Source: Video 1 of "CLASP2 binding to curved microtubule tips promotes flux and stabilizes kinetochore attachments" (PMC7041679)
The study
The authors ask how the different domains of CLASP2 contribute to mitosis in human U2OS cells. They remove the endogenous proteins CLASP1 and CLASP2 by RNAi, put back normal or mutant versions of CLASP2, and follow dividing cells.

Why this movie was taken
It is the reference pair for the live-imaging series, using parental cells with no CLASP2 construct added back. Upper row: mock transfection, no RNAi. Lower row: CLASP1 and CLASP2 RNAi. Left panels: merged image, with H2B-GFP (chromosomes/DNA) in green and microtubules, labelled with 20 nM SiR-tubulin, in magenta. Right panels: H2B-GFP alone, in white. The cells also carry photoactivatable GFP–α-tubulin, which is not shown. Spinning-disk confocal at 37°C, 60× objective; the methods give 11 z-planes 1 µm apart every 2 min. Each row has its own printed clock (hours:minutes), and the two clocks do not end at the same time. No scale bar is given.

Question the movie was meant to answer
How do the chromosomes and microtubules behave, and with what timing, as a cell divides with or without CLASP1 and CLASP2, and do the two conditions differ?

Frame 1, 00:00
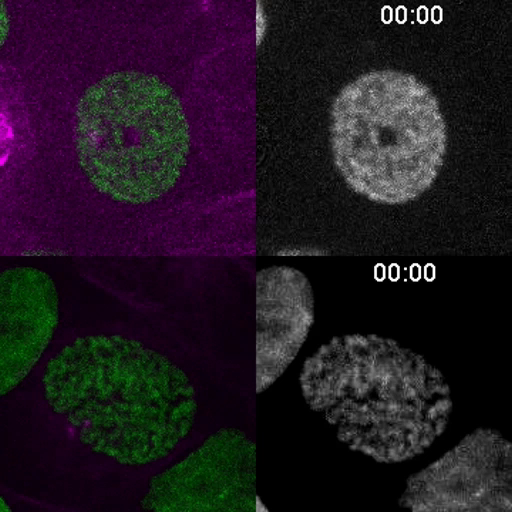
Both U2OS cells are preparing to divide, and both nuclei still look intact. H2B-GFP reports how tightly the DNA is packed, and SiR-tubulin reports microtubules. In a normal division, duplicated centrosomes separate, the nuclear envelope breaks down, and microtubules capture kinetochores to build a bipolar spindle. Anaphase normally waits until the spindle checkpoint is satisfied by attachment. From other work, CLASPs act at microtubule plus ends, where they suppress catastrophe, promote rescue and support tubulin addition at kinetochores, which feeds poleward flux and helps maintain spindle length and shape [PMC4265759]. Losing both is therefore expected to disturb spindle architecture, alignment or timing, which this pair can test.

The control cell is in late G2 or very early prophase: its chromatin is only finely textured. Two faint tubulin foci lie well apart over the nucleus and are probably its centrosomes, already separated. One coincides with a rounded H2B-poor area, so that area is more likely a dent made by a centrosome than a nucleolus. The depleted cell is further into prophase, its chromatin condensed into coarse threads, unlike the smoother interphase nuclei beside it. Two small, close tubulin foci at a nuclear indentation are probably its centrosomes, not yet far apart. CLASP loss thus has not prevented condensation. Because the cells start at different stages, timing should be compared from nuclear envelope breakdown, not clock zero.

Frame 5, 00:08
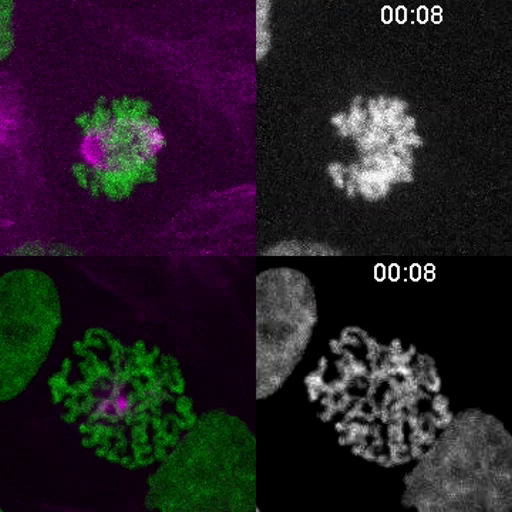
Both cells cross nuclear envelope breakdown, as judged from the loss of the smooth nuclear outline. The control does so between 00:02 and 00:04, and the CLASP-depleted cell between 00:06 and 00:08. The control's H2B mass then contracts and its two tubulin foci, which stay well apart throughout, strengthen and sit on opposite sides of the chromosomes by 00:08. This is an early bipolar prometaphase spindle, probably drawing chromosomes inward by dynein- and kinetochore-based capture.

The depleted cell separates its centrosomes in prophase but brings them back together at breakdown. Its foci move from close neighbours to about two and a half times that distance by 00:02 and stay there until 00:06, while thread-like chromosomes condense within an oval nucleus. By 00:08 the chromosomes spread loosely, and the foci, now much brighter, are again as close as at the start. With tubulin free to enter the nuclear space, microtubules are probably just reaching the chromosomes. Inward forces may have briefly beaten the outward sliding that holds poles apart; in other work, CLASP-depleted U2OS spindles also contract, but after an elongation phase [PMC4265759]. The foci could instead have separated in depth, with the axis now seen end-on, so this does not yet show a spindle defect.

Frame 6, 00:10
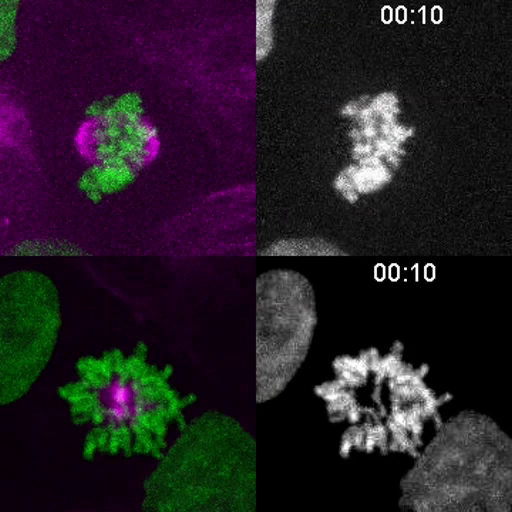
The CLASP-depleted cell has entered prometaphase proper: within 2 minutes its scattered chromosomes contract into a rosette around a brighter tubulin mass, with many arms pointing outward. Microtubules have probably captured kinetochores and drawn the centromeres inward, while chromokinesin-driven ejection forces push the arms away. Initial capture and inward transport therefore do not seem to require normal CLASP levels. A few thin chromatin strands still cross the cleared centre. Similar rings form transiently in normal prometaphase, so at 2–4 minutes after breakdown this could be an early bipolar spindle seen nearly end-on, or one whose poles remain close together. Whether the poles separate will distinguish these.

The control, 6–8 minutes after breakdown, is congressing its chromosomes. Its H2B mass narrows into a bent band between two tubulin-rich poles whose separation has barely changed, so chromosomes are moving toward the equator within an already bipolar spindle. The band remains broad and irregular, with a dense cluster at one end, so alignment is incomplete.

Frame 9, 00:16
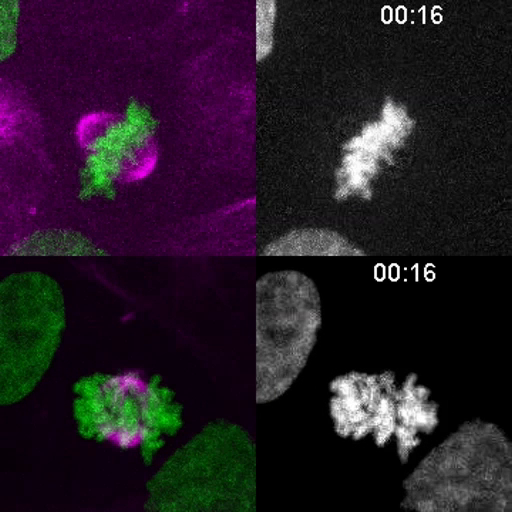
The CLASP-depleted cell now has a bipolar spindle and is starting to align its chromosomes. Tubulin stretches across the chromosome ring, then resolves into two poles on opposite sides by 00:14. By 00:16 H2B has filled the centre and flattened into a broad, ragged band between them. The poles were probably pushed apart by Eg5-type motors sliding antiparallel microtubules, though tilting of an end-on spindle into view could contribute. Either way, bipolarity does not require normal CLASP levels here.

The control reaches a metaphase-like plate: most chromosomes are aligned by 00:12, and the last projecting arms are largely drawn in by 00:14–00:16 as the spindle rotates, probably through cortical pulling on astral microtubules. At the same age, 8–10 minutes after breakdown, the control plate was tighter. The depleted cell therefore lags modestly. Its poles also look closer together, as weaker flux-coupled tubulin addition would predict, but tilt could shorten the apparent distance.

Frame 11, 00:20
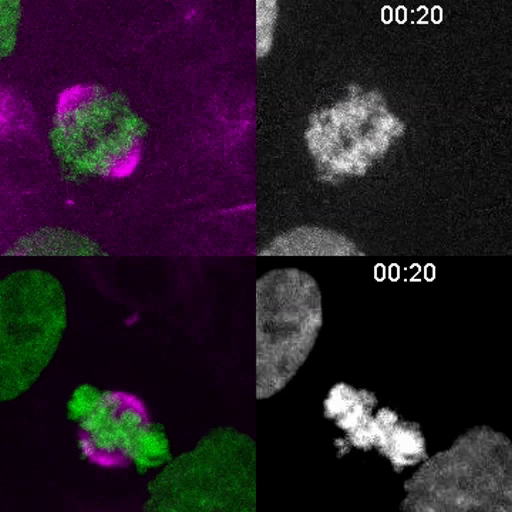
The control cell has probably just entered anaphase, 14–18 minutes after envelope breakdown. Its plate is tightest at 00:18. By 00:20 H2B has spread along the spindle axis and dimmed, with small gaps opening across its middle, while the poles have moved apart. A plate tilting face-on would bring the poles closer in projection, so the better reading is two chromatid sets beginning to separate. Satisfying the checkpoint would have released APC/C–Cdc20, allowing separase to cut cohesin, but a clear gap should confirm this.

The CLASP-depleted cell, 12–14 minutes after breakdown, has compacted most chromosomes into a lumpy plate as its spindle rotates. Bulk congression is therefore only modestly slowed. However, a small H2B fragment remains near one pole from 00:18 to 00:20, probably a chromosome lacking stable bipolar attachment. Weaker kinetochore–microtubule plus ends could explain it, although normal cells can also have late chromosomes. If it is unattached, it should hold anaphase back.

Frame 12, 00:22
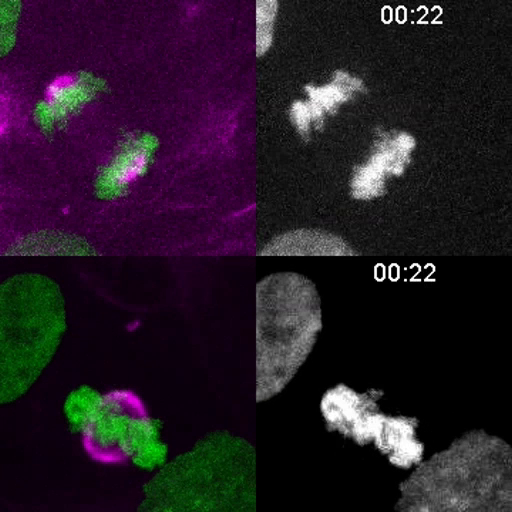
The control cell is now clearly in anaphase. Two well-separated H2B masses replace the single speckled one, confirming that sister chromatids were already parting at 00:20. Some chromosome arms trail toward the midzone, as expected when kinetochores lead, and no obvious chromatin bridge spans the gap. The chromatids have almost caught up with their tubulin foci, while the foci have moved farther apart. Kinetochore-fibre shortening (anaphase A) and spindle elongation (anaphase B) therefore appear to overlap.

The CLASP-depleted cell remains at a metaphase-like stage. The fragment near one pole is no longer visible there; it has probably joined the plate, though movement in depth could hide it. A faint tuft now projects on the opposite side, so alignment is still imperfect. The spindle is rounder than the control's at metaphase: about a tenth shorter and somewhat broader, so its length is roughly 1.3 times its width instead of 1.7. This fits reduced tubulin addition at kinetochores; in other work, U2OS spindles lacking both CLASPs were much shorter and almost as wide as long [PMC4265759]. The plate ends reach beyond the tubulin arcs, but they did so in the control too. At 14–16 minutes after breakdown, anaphase is not yet clearly delayed.

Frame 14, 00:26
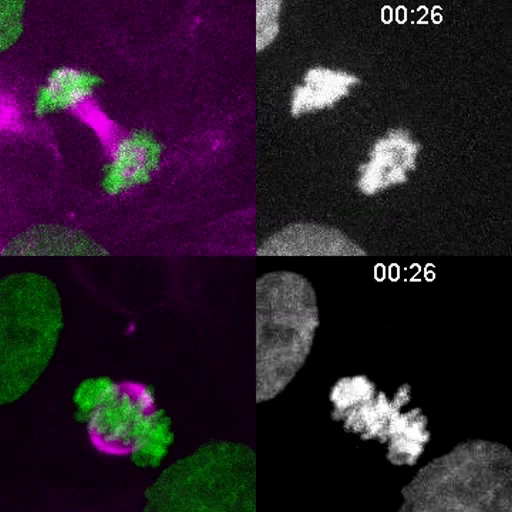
The control cell is leaving anaphase and reorganising its microtubules for cytokinesis, 22–24 minutes after envelope breakdown. Tubulin between the chromatid sets goes from a faint, broad haze at 00:24 to a narrow, intense bundle at 00:26, while the polar foci fade. This is the central spindle, probably crosslinked by PRC1 and centralspindlin and squeezed together by an ingressing furrow, although no membrane marker shows the furrow. The chromatid sets move only slightly farther apart and their trailing arms are drawn in, forming compact masses, as expected in late anaphase to telophase.

The CLASP-depleted cell remains unseparated at 18–20 minutes, now just past the age at which this control began anaphase. Its plate stays ragged, and the tuft has become a distinct arm or chromosome projecting toward one pole, inside a spindle that is still short and rounded. Unstable kinetochore attachments could be sustaining checkpoint signalling, but one cell held a few minutes longer is only a modest delay.

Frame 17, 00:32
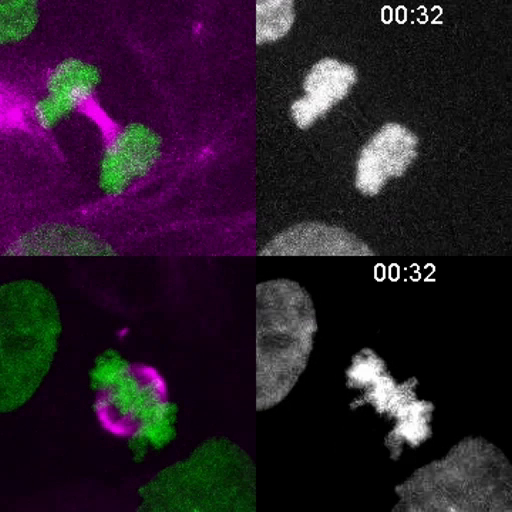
The CLASP-depleted cell is repeatedly gaining and losing chromosome alignment without entering anaphase. The arm projecting toward one pole is drawn back by 00:28, leaving a more compact plate, but by 00:30–00:32 H2B arms protrude toward both poles and from one plate end. Chromosomes can therefore reach the plate but are probably not all held there stably, as expected if kinetochore microtubules grow and shrink without CLASP-supported plus ends. Chromosomes rotating in depth could explain part of this. The spindle has kept the same slightly short, rounded outline since 00:20, so that shape was not just a passing tilt. At 24–26 minutes after breakdown, this cell has outlasted the control's anaphase onset by at least 6 minutes, consistent with continued checkpoint signalling.

The control cell is in telophase: its two chromatin masses become smoother, fuller and more evenly textured, suggesting early decondensation and nuclear reformation. The midzone bundle narrows further, probably compacting toward a midbody.

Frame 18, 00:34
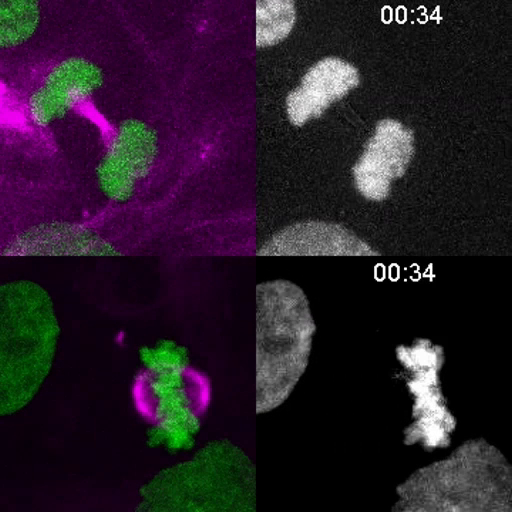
The CLASP-depleted cell swings its spindle roughly 30° and shifts it about half a spindle length within 2 minutes, while still holding its sister chromatids together. Plate and tubulin arcs turn as one unit, so chromosomes and microtubules remain mechanically coupled. Cortical dynein pulling unequally on astral microtubules is the probable cause. In other work, CLASP1 helps hold the spindle in place, probably by stabilising astral microtubules captured at the cortex [PMC5566832], so loose anchoring after depletion is a plausible reason, though the asters are not visible.

Most arms that projected toward the poles are gone, leaving one faint tuft; they were probably drawn back in, though the changed view may hide some. The plate is as narrow as the control's was at metaphase, so good alignment remains reachable; its ends flare beyond the tubulin arcs, as plate ends also did in the control. The spindle keeps its slightly short, rounded outline in this new orientation, which strengthens that reading. At 26–28 minutes after breakdown, anaphase is at least 8 minutes later than in the control.

The control continues telophase, with smoother, fuller chromatin masses and a slightly thinner midzone bundle.

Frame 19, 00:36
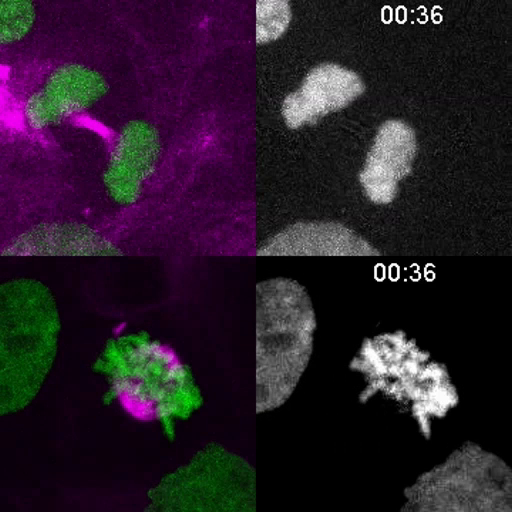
The CLASP-depleted cell turns its spindle back again, by roughly 45° in 2 minutes, while its compact plate opens into a broad, speckled H2B mass with small gaps and two rod-like arms projecting on the same side. The turn reverses the previous swing and returns the axis to near its 00:32 direction. One possibility is that separase has just cut cohesin: the control looked similar at anaphase onset. However, the control's poles moved apart then, whereas here pole separation is unchanged, and the gaps do not form a continuous line between two chromatid sets. Tilting of the plate partly face-on fits at least as well, helped by loosely held chromosomes. A clean split next would favour anaphase, at 28–30 minutes after breakdown; a return to a narrow band would favour tilt. Swinging one way and then back suggests that cortical pulling on the spindle is poorly balanced.

The control's daughters continue telophase: their chromatin outlines are smoother, and the midzone bundle bends as the nuclei shift, while still linking them.

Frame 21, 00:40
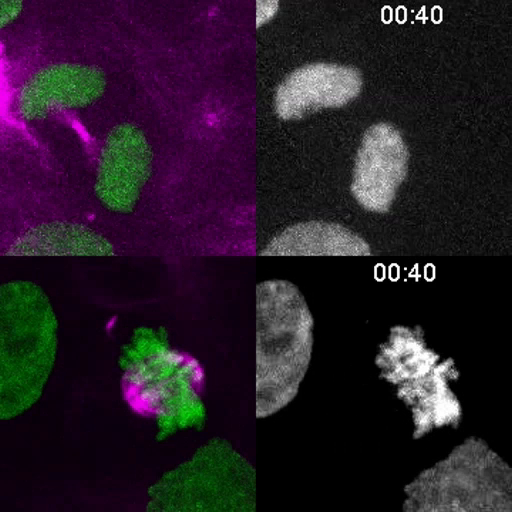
The CLASP-depleted cell has still not entered anaphase, so the broad H2B mass at 00:36 was most likely a tilted, loosely organised plate. No clean gap opens between the poles. Instead, H2B narrows again within the spindle, leaving two uneven lobes along the plate, perpendicular to the pole-to-pole axis, so these are not separating sister sets. The two rods on one side are mostly drawn in, while a new projection appears toward the opposite pole by 00:38 and persists. This supports continued gain and loss of alignment, probably because kinetochore fibres cannot balance growth and shrinkage on the two sides. The spindle turns again but does not elongate. At 32–34 minutes after breakdown, the cell is at least 14 minutes past the control's anaphase onset, consistent with sustained checkpoint signalling.

The control's daughters are reforming interphase-like nuclei, now smooth and rounded. Their midzone bundle thins and loses its bright, broad contact with the nuclei, as expected when it compacts into a midbody.

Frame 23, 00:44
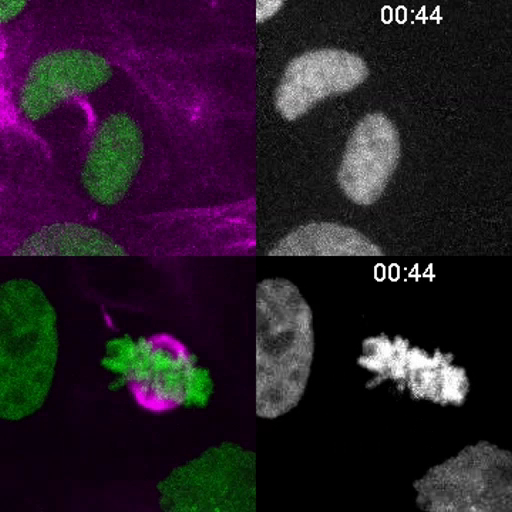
The CLASP-depleted cell again gathers its chromosomes into a plate but still does not separate them. The two H2B lobes merge into one continuous band by 00:42, which narrows further by 00:44, and the projection toward one pole is largely drawn in. Congression forces therefore still work, but a thin arm now extends from the opposite face, near one end of the plate and outside the tubulin arcs, so alignment remains incomplete. That arm lies where fewer spindle microtubules are visible, which may make stable attachment harder there, although the control's plate ends also reached beyond its spindle without delaying it.

The plate and tubulin arcs turn together by about 35° over 4 minutes, without the poles moving apart, so this is rotation rather than anaphase B. At 36–38 minutes after breakdown, anaphase is at least 18 minutes later than in the control, consistent with continued checkpoint signalling.

The control's daughter nuclei move slightly closer and their midzone bundle bends, perhaps as the cells respread; it has not visibly been severed.

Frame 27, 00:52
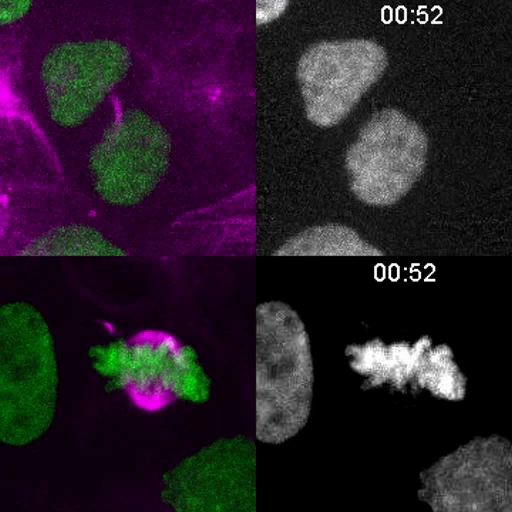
The CLASP-depleted cell remains held before anaphase, with a spindle that has stopped making large turns but still cannot keep its plate in order. H2B broadens with small gaps by 00:46, then thin arms protrude toward one pole from 00:48, while short stubs persist on the opposite face. Continued ragged alignment despite only slight rotation makes tilt alone a weaker explanation and favours unstable kinetochore–microtubule attachments. The poles have not moved apart, and the plate ends still extend beyond the tubulin caps, one bending toward a pole. At 44–46 minutes after breakdown, anaphase is at least 26 minutes later than in the control, probably through sustained checkpoint signalling.

The control's daughter nuclei enlarge and lose their elongated or indented shapes, while H2B becomes slightly dimmer and more spread out. Chromatin decondensation, nuclear import and flattening as the daughters respread could all contribute. The short tubulin bridge persists, so microtubule severing at abscission has not visibly occurred.

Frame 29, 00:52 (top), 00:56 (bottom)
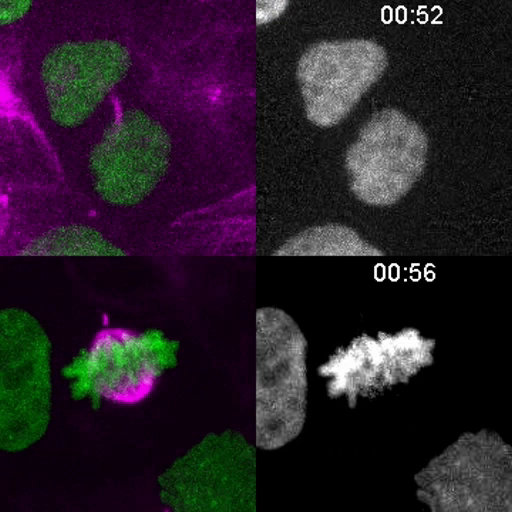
The CLASP-depleted cell is still held before anaphase, and its spindle has started turning again, so the calmer phase noted at 00:52 was only a pause. Plate and tubulin arcs rotate together by roughly 35° in 4 minutes, most of it by 00:54, while the spindle shifts toward the neighbouring interphase nucleus. Unequal cortical pulling remains the likely cause.

The plate end that had bent toward a pole falls back into line by 00:54, so chromosomes can still be realigned. Yet an arm near the other end points more distinctly toward that same pole, and H2B remains broad and speckled. No gap divides it into two sets and the poles have not moved apart, so the speckling probably reflects loose alignment or tilt. At 48–50 minutes after breakdown, anaphase is at least 30 minutes later than in the control, consistent with lasting checkpoint signalling.

The control's clock has stopped at 00:52, so its unchanged daughters carry no new information about abscission.

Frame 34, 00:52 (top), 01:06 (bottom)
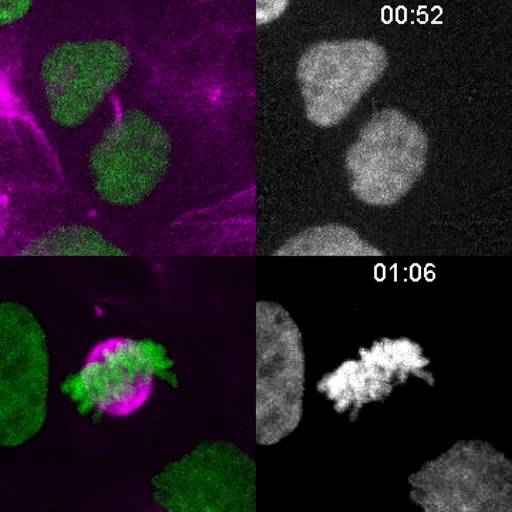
The CLASP-depleted cell remains held before anaphase, and its plate goes through another cycle of tightening and loosening. The broad H2B mass narrows to a compact band by 01:00–01:04, then widens and becomes speckled again by 01:06, as one plate end bends toward a pole. The spindle's orientation changes little, so large swings are not needed to disorder the plate, though tilt in depth could still add to its apparent width.

The arm near the opposite plate end points toward that same pole throughout, while a second arm nearer the middle appears by 01:00 and is largely drawn in by 01:04. Some chromosomes thus recover quickly and others do not, probably because attachment stability varies between kinetochores.

The poles stay close together and the chromatin stays condensed, so neither anaphase nor mitotic slippage is visible. At 58–60 minutes after breakdown, anaphase is at least 40 minutes later than in the control, whose clock remains stopped.

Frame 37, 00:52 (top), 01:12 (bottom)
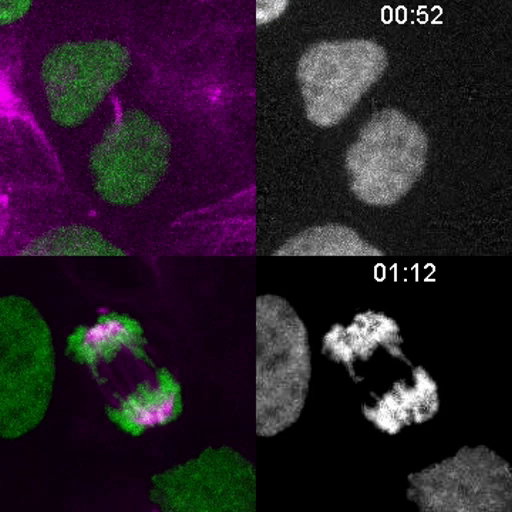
The CLASP-depleted cell finally enters anaphase, between 01:08 and 01:10. At 01:08 most projecting arms have been drawn in, although the plate is no narrower than at 01:06 and one end still bends toward a pole. By 01:10 H2B has spread along the spindle axis while the poles move apart, and by 01:12 two chromatid sets are widely separated. This time the poles do elongate, unlike the false alarm at 00:36. The last kinetochores probably attached stably enough to silence the checkpoint, releasing APC/C–Cdc20 and separase. The plate had been narrower several times before without anaphase, as at 00:34 and 01:02, so a compact plate alone was not the trigger.

Onset comes 60–64 minutes after breakdown, against 14–18 in the control, yet separation itself takes a similar few minutes. The machinery for cutting cohesin, pulling chromatids poleward and elongating the spindle therefore still works; the delay lies before anaphase.

Chromatids crowd around compact tubulin foci, with only faint microtubules between them. Several arms trail, and one thin strand nearly spans the gap. It could be stretched arms, a late-resolving bridge or a merotelic attachment; whether it retracts will help decide.

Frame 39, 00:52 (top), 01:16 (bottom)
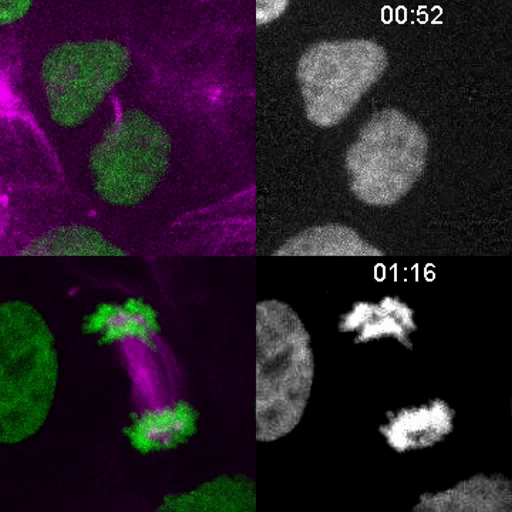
The CLASP-depleted cell completes chromatid segregation and starts building its central spindle, 68–70 minutes after envelope breakdown. The chromatid sets move apart by about another 40%, so anaphase B continues well even though the metaphase spindle was short. The thin strand no longer spans the gap by 01:14, which favours stretched arms or a bridge that resolved late over a persistent one. A small H2B speck beside one set at 01:14 has apparently rejoined it by 01:16. It was probably the tip of a trailing arm, though a briefly lagging merotelic chromatid is possible. No lagging chromatin remains visible in the gap.

Midzone tubulin goes from faint strands at 01:14 to a broad, curved bundle at 01:16, while the polar foci fade. This switch comes about 6 minutes after anaphase onset, as in the control, so mitotic-exit timing looks near normal. The bundle is wider than the control's was then, perhaps because furrow squeezing is less advanced.

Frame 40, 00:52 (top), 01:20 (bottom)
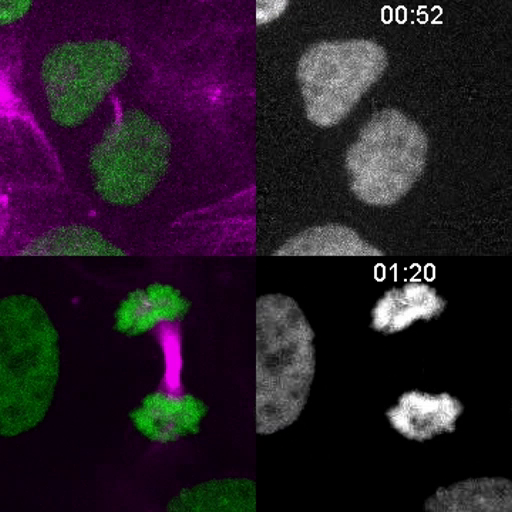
The CLASP-depleted cell is turning its central spindle into a compact bundle for cytokinesis, 72–74 minutes after envelope breakdown. Between 01:16 and 01:20, with no 01:18 view in between, midzone tubulin collapses from a broad, curved array into a narrow, much brighter rod, flared where it meets each chromatin mass. An ingressing furrow is probably squeezing microtubules already crosslinked by PRC1 and centralspindlin. This supports the earlier guess that the wide bundle simply preceded furrowing. In other work, CLASP1 is a midzone protein whose depletion perturbs the central spindle [PMC8500333], yet bundling here proceeds after depletion; residual protein could contribute. The control formed a similar bundle 6–8 minutes after anaphase onset, so any lag is only a few minutes.

The chromatin masses stop moving apart and are slightly closer than at 01:16, so anaphase B has essentially ended; the control's sets also drew a little closer after its bundle formed. The trailing arm on one set has been drawn in, and no H2B spans the gap. Both masses remain bright and lobed around H2B-poor centres, probably where the poles sat, so extensive decondensation is not yet visible.

